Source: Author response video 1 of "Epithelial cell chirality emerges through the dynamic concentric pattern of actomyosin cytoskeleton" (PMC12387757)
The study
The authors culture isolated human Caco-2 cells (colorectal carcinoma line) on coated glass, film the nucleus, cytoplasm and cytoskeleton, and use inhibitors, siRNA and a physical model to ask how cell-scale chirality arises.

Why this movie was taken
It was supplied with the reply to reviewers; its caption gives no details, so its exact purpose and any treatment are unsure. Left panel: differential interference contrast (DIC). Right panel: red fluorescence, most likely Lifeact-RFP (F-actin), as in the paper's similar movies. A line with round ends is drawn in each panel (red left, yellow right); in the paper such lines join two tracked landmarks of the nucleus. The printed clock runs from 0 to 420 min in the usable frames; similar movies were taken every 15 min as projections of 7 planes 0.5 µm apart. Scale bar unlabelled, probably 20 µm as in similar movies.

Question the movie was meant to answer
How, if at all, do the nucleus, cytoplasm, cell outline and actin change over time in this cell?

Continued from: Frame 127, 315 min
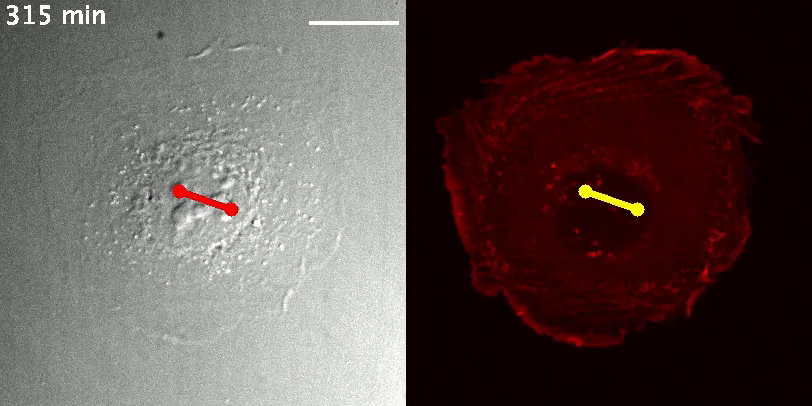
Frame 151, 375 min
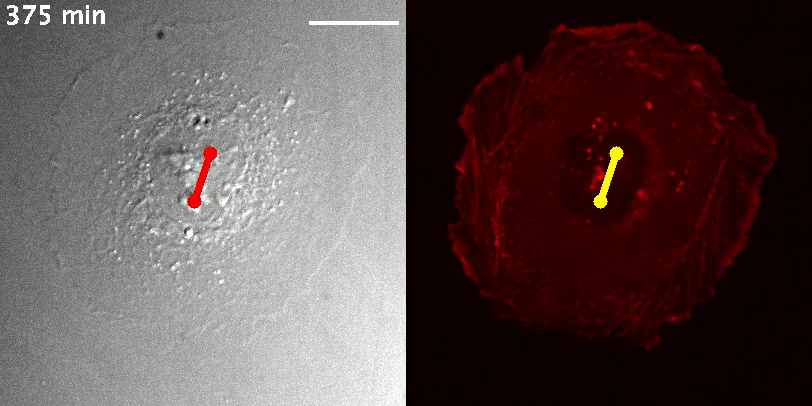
The nucleus turns clockwise through another quarter-turn. Its landmark line swings about 21–24° in each 15 min, for roughly 505° in 375 min, and its internal texture also turns close to 90° over the hour. The bright granule circles by about 80°, from the nucleus's right to below it, and late on a dark-centred pair of bodies above the nucleus moves in step. Nucleus and perinuclear layer thus stay coupled while the nucleus shifts about 8 µm toward the upper edge, mostly in the last 30 min. Midway, the granular cytoplasm stretches obliquely without its long axis clearly turning, then rounds up, which suggests a deformable layer circulating within the cell's shape.

The edge splits into lobes at the left and lower right. The left lobe is smoothed away, the right margin bulges, and the lower-right cleft fills. The cell ends rounder, its upper margin about 5 µm further out, probably through Arp2/3-driven growth. Long bundles, probably stress fibres, now line both flanks, but no whole-array rotation is resolved.

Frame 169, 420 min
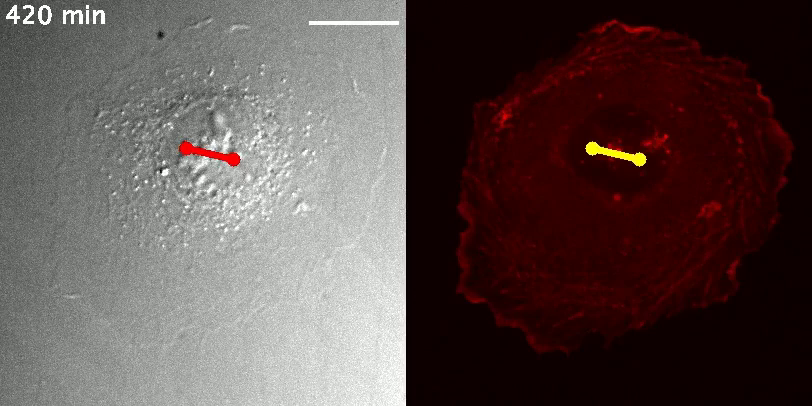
The nucleus keeps turning clockwise with its surroundings. Its landmark line swings about 85°, for roughly 590° in seven hours, with a jump of 35° in the middle 15 min. That jump is not real: the line's ends there lie on straight paths between their 375 and 420 min positions, which shortens the line and makes it swing fastest midway. The nucleus's internal texture turns steadily, about 22–24° in each 15 min or roughly 70° in all, while the nucleus moves about 6 µm toward the upper edge. The bright granule climbs from below the nucleus to its left, and a Lifeact-rich punctum passes from its lower right to directly below, each by about 55–60°. Any slip is therefore small, and coupling remains close.

The left-flank bundles break into short clumps and disappear. The lower-left margin retracts behind a straight, actin-rich lower border, then spreads back by several micrometres, probably through Arp2/3-driven growth. Edge-parallel bundles, probably contractile arcs, now curve along the upper and right margins. The persistent rotation thus survives repeated replacement of peripheral actin, favouring a distributed torque, though its source is not resolved.

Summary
A lone, spread Caco-2 cell keeps its interior turning in one direction while its edge is continually rebuilt. The nucleus rotates clockwise as displayed at about 20° per 15 min: roughly 60–70° by 60 min, nearly a half-turn by 135 min, about a full turn by 270–285 min and 570–590° by 420 min. Granules circle the same way at the same pace. The landmark line suggests bursts, slowing and slip, but it was placed at only some times and interpolated between them; nuclear texture and the bright granule show no clear lasting lead of either. The nucleus also wanders, about 7 µm toward the lower edge by 75 min and later back and forth.

Meanwhile Lifeact-rich lamellipodia, ruffles and bundles form and collapse locally, probably through Arp2/3-driven growth, myosin contraction and adhesion turnover. The cell changes from round to D-shaped (225 min), elongated (255 min), polygonal (285 min) and broad with an off-centre nucleus (420 min). Rotation survives all of this, favouring a distributed actomyosin torque. In fibroblasts, chiral actin swirling needs the formin mDia1 and continues without a nucleus, though anti-clockwise (PMC9922260); this movie does not show its torque source.

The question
Largely answered for this cell. The nucleus and the cytoplasm around it turn persistently clockwise. Perinuclear DIC texture and Lifeact puncta 9–15 µm from the nuclear centre shift by about 15–20° per 15 min; farther out the match weakens, and in the outer lamella no consistent turn is detected. The outline enlarges and remodels without an evident matching rotation (0, 135, 255 and 420 min). No bundle array visibly rotates, though 15 min sampling may miss fast flow. The recording is the same as the paper's Video 1, which names no treatment. In the paper's CK666 movie the landmark line still turns clockwise, about 370° in 420 min, and in its blebbistatin movie it stalls after about 75°, which fits a need for myosin more than for Arp2/3. Each is one cell, so population bias and mechanism remain open here, and the viewing side is not stated.

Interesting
1. The bright granule travels about 560–570° against about 575° for nuclear texture and 590° for the line, so coupling is close over more than one and a half turns. Confidence is good for the match, moderate for the cause. Faster three-dimensional tracking with LINC complex disruption would test whether the nucleus is driven or carried.

2. The cell spreads to about 1.6 times its starting area, roughly 2,500 to 4,000 µm², yet turning does not slow and may be slightly faster in the second half (about 22° against 19° per 15 min). Torque and drag may scale together, or torque may arise near the nucleus. Confidence in the spreading is good, in the interpretation low. Micropatterns of different areas would test it.

3. The nucleus ends near the upper margin, still turning, while the lower lamella is wide. Positioning and rotation may therefore use partly separate forces. Confidence is moderate for the observation, low for the cause. Laser-cutting bundles on one side or perturbing microtubules, while measuring both motions, could separate them.

